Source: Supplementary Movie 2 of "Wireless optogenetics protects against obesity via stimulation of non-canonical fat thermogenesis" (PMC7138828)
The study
The authors build a small implantable wireless blue-light device for mouse subcutaneous fat and express the light-gated cation channel channelrhodopsin-2 (ChR2) in fat cells. They test what light stimulation does to calcium, heat production and metabolism, in cultured cells and in mice.

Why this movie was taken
It belongs to the cell-culture tests of the light stimulus. Differentiated mouse beige adipocytes expressing ChR2 are loaded with the calcium indicator Fluo-8 (green, brighter when calcium rises) and imaged by fluorescence microscopy with a 20x objective. The ChR2 vector listed also carries EYFP, which might add to the green signal. Blue light is given at 10 Hz with 5-ms pulses; the methods state 30 s of stimulation. There is one image panel, with a printed label for the light state (Light OFF in the first frame). Playback is at double speed (2x). The movie ends with two stills side by side, labelled before and after light stimulation. No clock or scale bar is visible in the frames supplied.

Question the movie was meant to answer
Does the calcium signal in ChR2-expressing adipocytes change with blue-light stimulation, and if so how, when and in which cells?

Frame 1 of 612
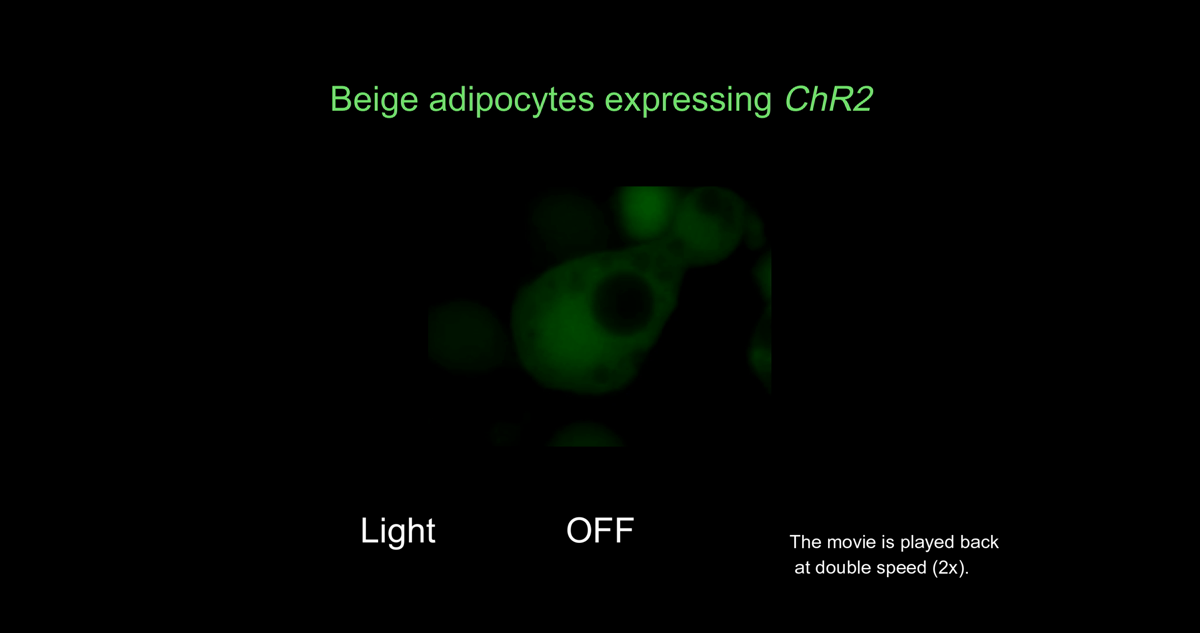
These beige adipocytes are resting, with low to moderate Fluo-8 signal before stimulation (label: Light OFF). The large central cell holds dye throughout its cytoplasm, which is pressed around one big round void and several smaller ones. These are most likely lipid droplets, since a water-soluble dye is excluded from fat, whereas a nucleus would usually fill with it. The brighter region beside the big droplet is probably thicker cytoplasm or the nucleus, not necessarily a calcium hotspot. Neighbours differ in brightness, which could reflect resting calcium, dye loading, EYFP from the vector or focus, so each cell is best compared with itself.

In beige fat, sympathetic noradrenaline normally drives lipolysis and heat production through UCP1. Other work also describes a UCP1-independent route, in which SERCA burns ATP pumping calcium into the endoplasmic reticulum while ryanodine receptors leak it back out. ChR2 bypasses the receptors: blue light opens a cation channel that admits mainly sodium and protons, plus some calcium, and depolarises the membrane. Calcium could then rise by direct entry, voltage-gated channels or store release.

The test is whether 10 Hz pulses raise cytosolic calcium. Fluo-8 is itself excited by blue light, so imaging may already open some ChR2, and this baseline may not be truly dark.

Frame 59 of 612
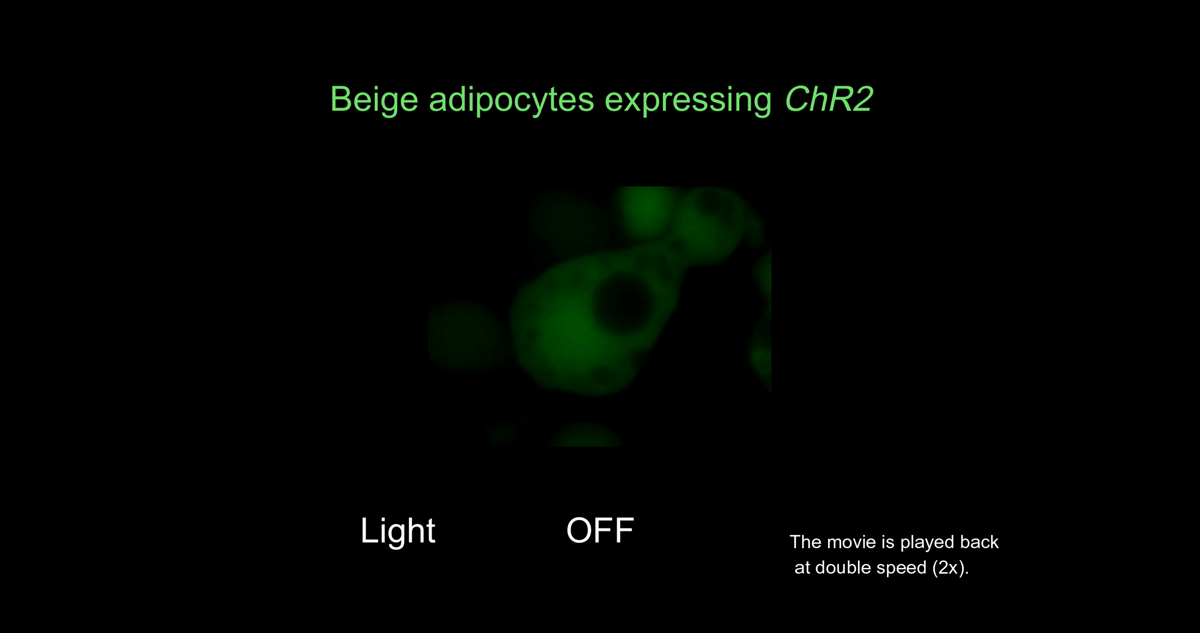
The adipocytes are already drifting slowly before any stimulus, with the label still OFF. Fluo-8 climbs by roughly 8 to 10% in the large central cell and in the neighbour touching its narrow end, while the brightest neighbour dims by about 6%. No cell shows a spike, oscillation or wave. Calcium could be creeping up in the two brightening cells, if entry and leak slightly exceed removal by SERCA and plasma-membrane pumps. The imaging light could itself cause this by holding some ChR2 open, since excitation light is known to stimulate opsins in other cells (PMC5476805), so the worry about a baseline that is not truly dark grows.

Other causes fit too. A settling focal plane would brighten cells moving into focus and dim others, and bleaching could explain the dimming alone. Small droplets in the central cell also become slightly clearer, which favours some focus change.

This is therefore a sloping baseline. A response to the pulses must show as a change in that slope or a step away from it, not merely as a brighter cell.

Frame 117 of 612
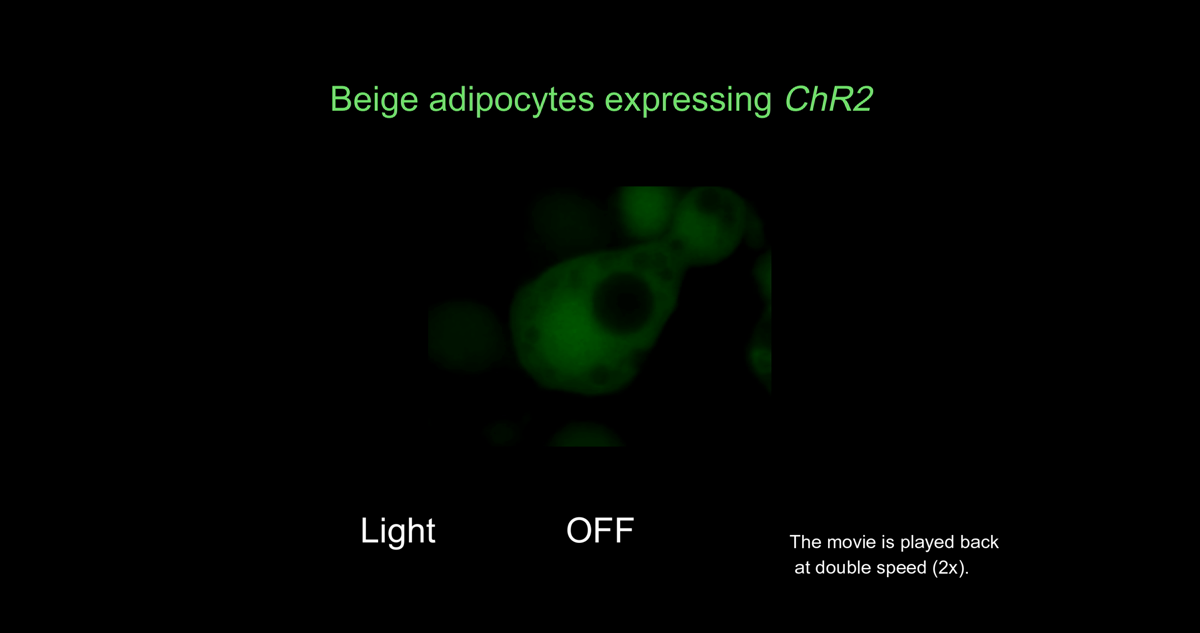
The large central adipocyte and the neighbour at its narrow end keep brightening with the label still OFF, at about the same pace as before. By now Fluo-8 in both is about one fifth above its starting level, while the brightest neighbour has lost about one seventh of its signal. This is not a stable rest: either calcium is accumulating slowly without the stimulus, perhaps because imaging light opens some ChR2, or focus and bleaching are changing the signal. No spike or wave appears, so regenerative store release is not evident.

The central gain is largest in the thick region beside the big droplet but extends through the whole cytoplasm, with no front moving in from the membrane. Opposite drifts in adjacent rounded cells would fit a slow focus shift, though cells that differ in ChR2 or calcium clearance could also diverge. The large droplet keeps its size, as expected over so short a time, since shrinkage by lipolysis usually takes far longer.

The baseline remains usable only if this steady slope is taken into account.

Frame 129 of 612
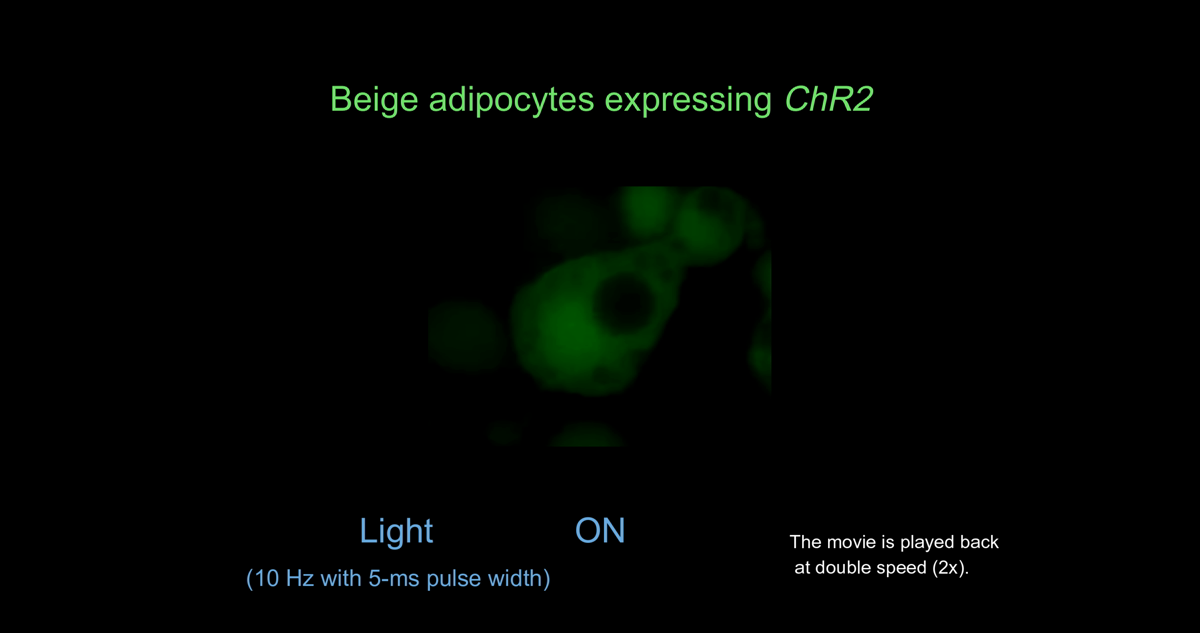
The stimulus has just begun (label now ON, 10 Hz with 5-ms pulses), but the adipocytes do not yet show a calcium response beyond the slow drift already under way. Fluo-8 brightens abruptly in every cell at once as the light comes on, by about 60 to 90%, then is back at its level from just before the light by the current frame. The jump affects bright, faint and out-of-focus cells alike, with no spread from membrane to interior. That most likely reflects a blue pulse adding excitation to Fluo-8, and to any EYFP, during a camera exposure. A real calcium transient should vary between cells and usually clears more slowly, as pumps and buffers remove the ion.

ChR2 opens within milliseconds, so cation entry and depolarisation have probably started in expressing cells, though Fluo-8 cannot report voltage. Any calcium entering so far is too little to see, or is being buffered and pumped away. The response should be judged from the level between flashes against the earlier slope, or after the light ends.

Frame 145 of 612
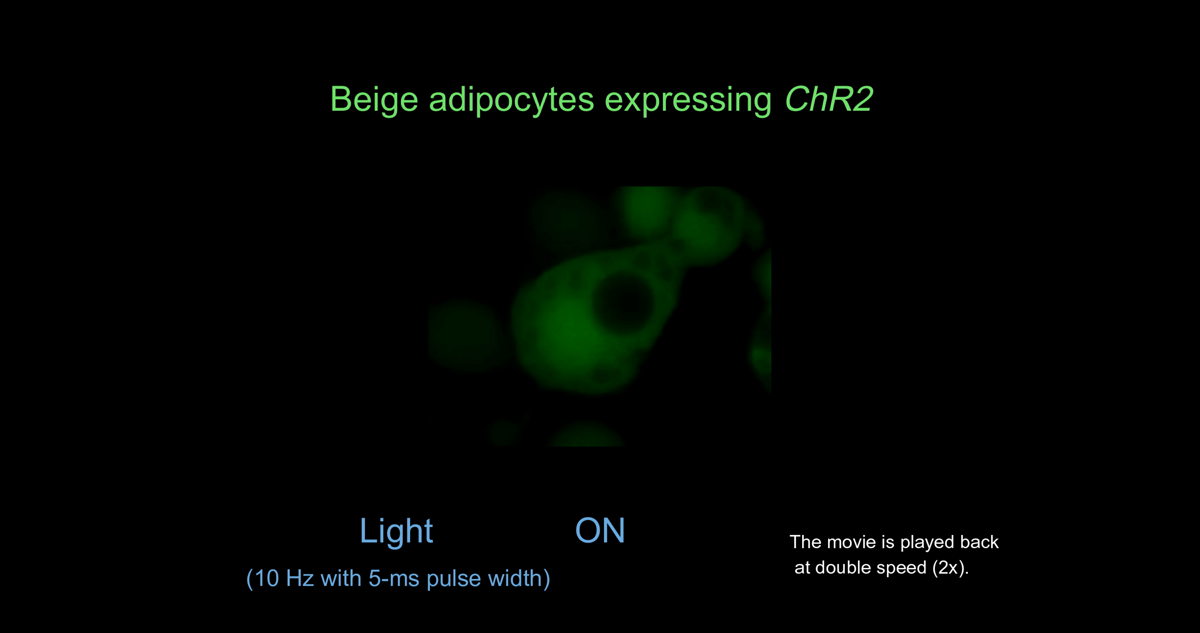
The adipocytes show a second very brief shared flash in this interval, near frame 143, but no calcium response that outlasts it. Fluo-8 brightens in every cell by about the same factor as at light onset and is back at its previous level by the current frame. The large central cell and its touching neighbour then sit only 1 or 2% above their levels after the first flash, just what their drift before the light would give. No bright front spreads inward from any membrane.

The repeat so soon after onset again fits a stimulus pulse adding excitation to Fluo-8 or EYFP. If ChR2 is opening with each pulse, the calcium entering is probably small, because the channel carries mostly sodium and protons and is open for only part of each 100-ms cycle. Buffers, SERCA and plasma-membrane pumps could clear that much between pulses. A response relying on voltage-gated entry or store release might need more pulses to build up, but weak ChR2 expression would look the same so far.

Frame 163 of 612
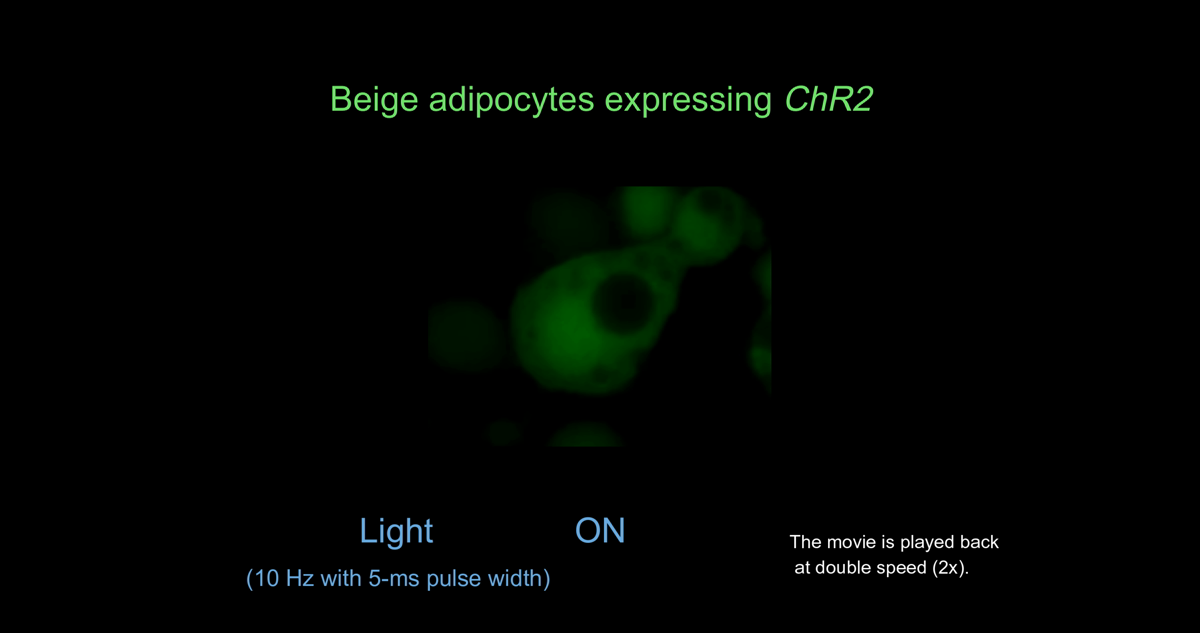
The adipocytes still show no response that stands out from their earlier drift. Fluo-8 brightens once, briefly, in every cell together near frame 161, the third such flash since the light came on, and is back at the previous level by the current frame. The large central cell, its bright neighbours and the faint out-of-focus cells all take part with no visible order or spread. A calcium wave passed between coupled cells would be expected to show delays, and a ChR2-driven rise should vary with each cell's expression. The flashes therefore look like stimulus light adding to Fluo-8 or EYFP excitation. Only occasional flashes from a 10 Hz train would fit most pulses missing the camera's exposures, though the exposure timing is not given.

Between flashes the central cell and the neighbour at its narrow end rise by about 2 to 3%, no faster than before the stimulus, and the brightest neighbour goes on dimming. Any calcium admitted by ChR2 is either being matched by buffering, SERCA and plasma-membrane pumps, or is hidden in this drift. The large lipid droplet is unchanged.

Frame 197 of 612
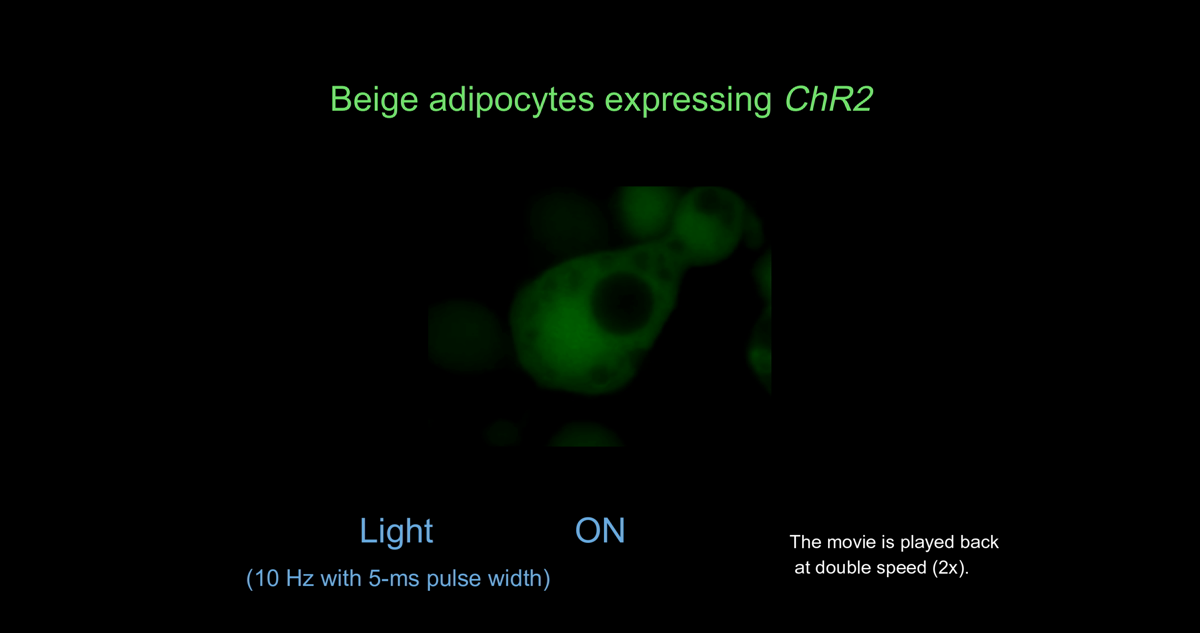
The large central adipocyte continues the slow Fluo-8 climb that began before the stimulus, gaining about 5% here. The neighbour touching its narrow end also rises by a few per cent, while the brightest neighbour dims by about 4%. No shared flash is evident in this interval, so the climb is not just added excitation. Its pace in the central cell matches that with the light off, however, so the pulses have not visibly changed it.

The simplest reading is that one process runs through both periods. That could be a slow calcium gain, with entry slightly ahead of SERCA and plasma-membrane pumps and perhaps driven by imaging light on ChR2, or a gradual change in focus or dye distribution. A ChR2 response to the 10 Hz train could be hidden within it, if small, but need not be invoked. No wave crosses the cell or passes to the neighbour. The large lipid droplet is unchanged.

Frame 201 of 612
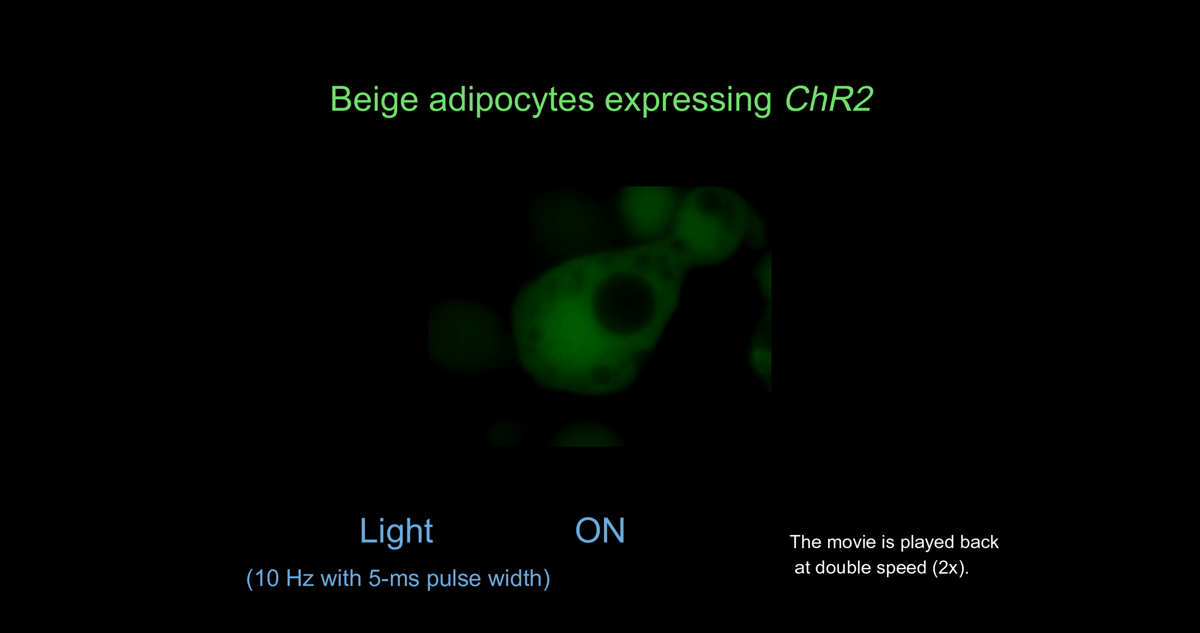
The adipocytes do not add a clear calcium response here. Fluo-8 flashes once in every cell, including the faint, out-of-focus ones, and is back near its earlier level within a frame or two. This fourth shared flash since the light came on, with no delay between the touching cells and no front moving inward from the membrane, again fits a stimulus pulse adding excitation to Fluo-8 or EYFP. Calcium released or admitted through ChR2 would probably linger while SERCA and plasma-membrane pumps cleared it.

After the flash the large central cell is exactly where it was, and so, within small fluctuations, are its neighbours. The slow drift that began before the stimulus is thus neither stepped up nor reset by the flash, as expected if extra excitation and not a calcium load produced it. The large lipid droplet keeps its size, and no cell contracts or swells.

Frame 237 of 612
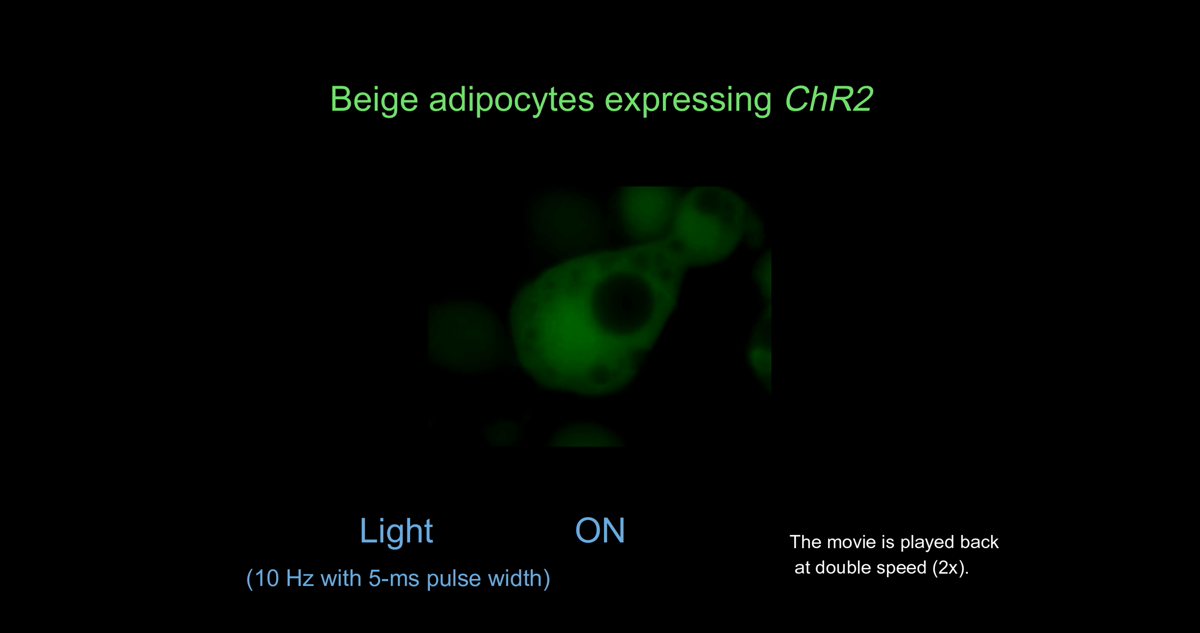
The large central adipocyte keeps up its slow Fluo-8 climb, gaining about 4 to 5%, most visibly in the thick region beside the large lipid droplet. The neighbour at its narrow end gains little and seems to be levelling, while the brightest neighbour dims a little further. The central climb has the same pace as before the light came on, so it cannot be credited to the pulses, even though it could still be calcium. Entry or release may be slightly ahead of SERCA and plasma-membrane pumps, or a slow focus change may be bringing more dye into view.

The diverging cells argue against a uniform brightness change, but focus can also act differently on cells at different heights. The larger change beside the droplet need not mean local release, since thicker cytoplasm, or a dye-filled nucleus, gives more signal for the same rise. There is no visible starting point and no front. The large droplet is unchanged.

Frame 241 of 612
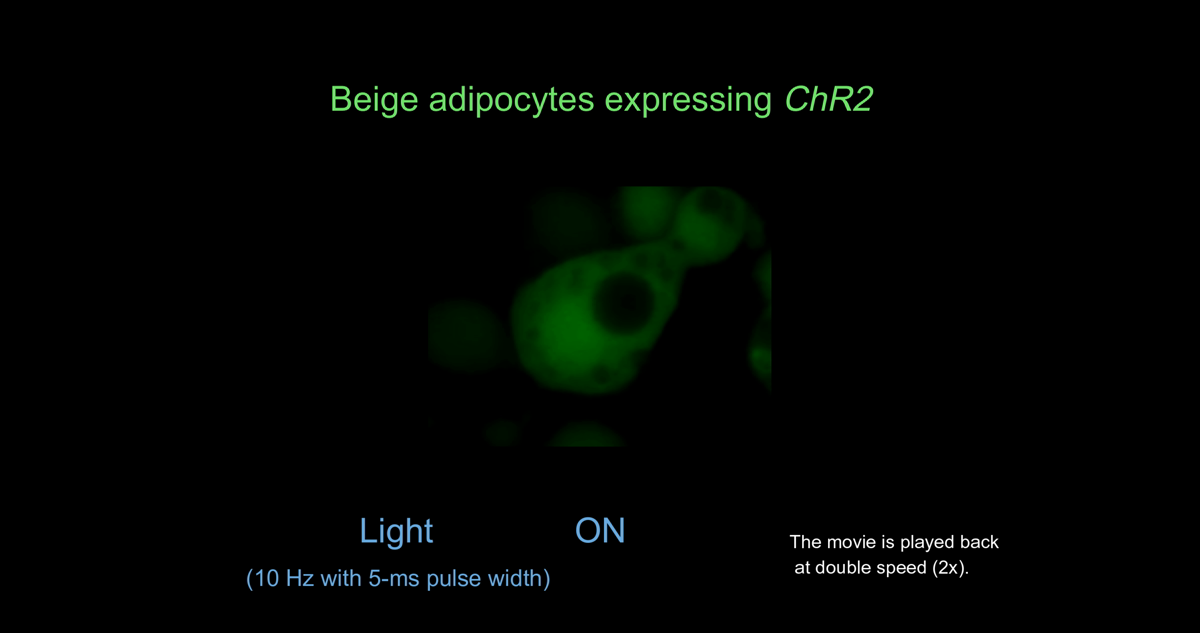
The adipocytes show no new calcium response over these few pulses. Fluo-8 flashes once in every cell, faint and out-of-focus ones included, and is back at its earlier level by the current frame. Clearance that fast, in all cells at once, would be surprising for SERCA and plasma-membrane pumps after a real calcium load.

At least five shared flashes have now appeared, and they are not evenly spaced: the first two gaps were about 16 and 18 movie frames and the next two about 40. The longer gaps are roughly twice the shorter ones, as if some flashes were missed. A slow beat between the 10 Hz pulses and the camera exposures could give that pattern, though exposure timing is unknown. Synchronised calcium oscillations would be unlikely to rise and fall this sharply in separate cells.

ChR2 is probably being driven by the many pulses the camera misses, yet the central cell sits at its previous level after the flash. Its slow drift gains no support as a response.

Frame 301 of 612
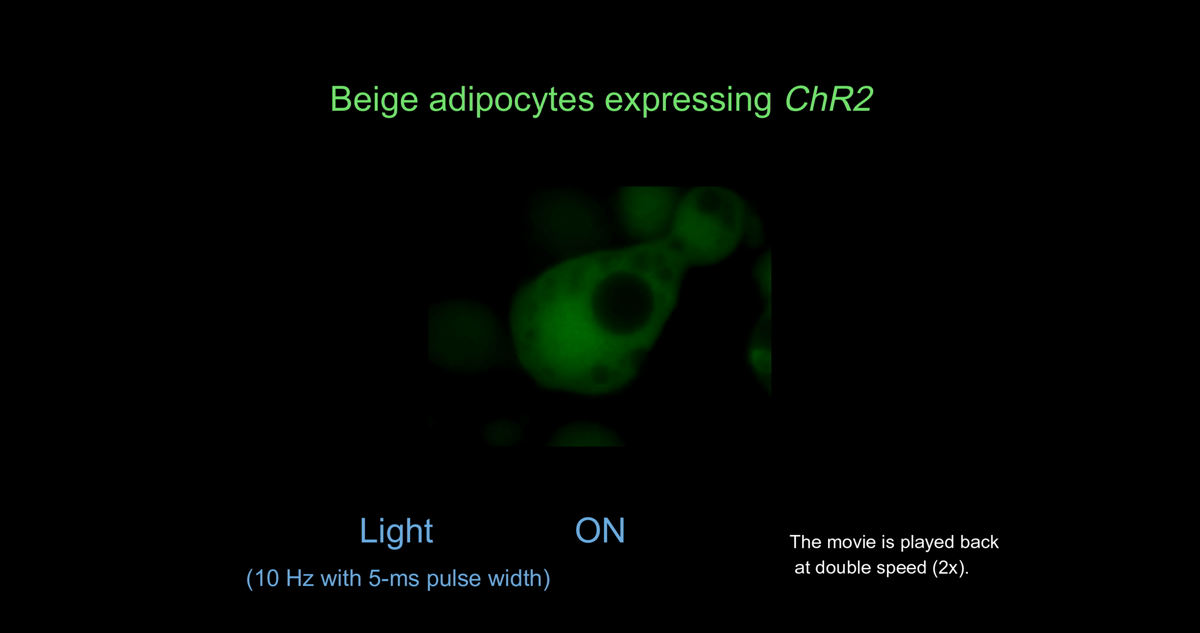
The large central adipocyte carries on its slow Fluo-8 climb, gaining about 5% through the cytoplasm, with no step, spike or moving front. The neighbour touching its narrow end has stopped rising and is level or slightly down, and the brightest neighbour loses about a tenth of its signal. The touching cells, which brightened together earlier, now differ. That argues against calcium passing quickly through their contact, and against a simple change in lighting.

No shared flash is evident through this long stretch, yet the central climb does not pause or speed up, so visible flashes and climb are separate. Its pace is no faster than before the stimulus. Calcium entry slightly ahead of SERCA and plasma-membrane pumps remains possible, but nothing ties it to the pulse train. Regenerative store release would more likely give a sharp transient or wave, and none appears.

The large droplet's edge looks somewhat sharper at unchanged size, so focus may account for part of the change.

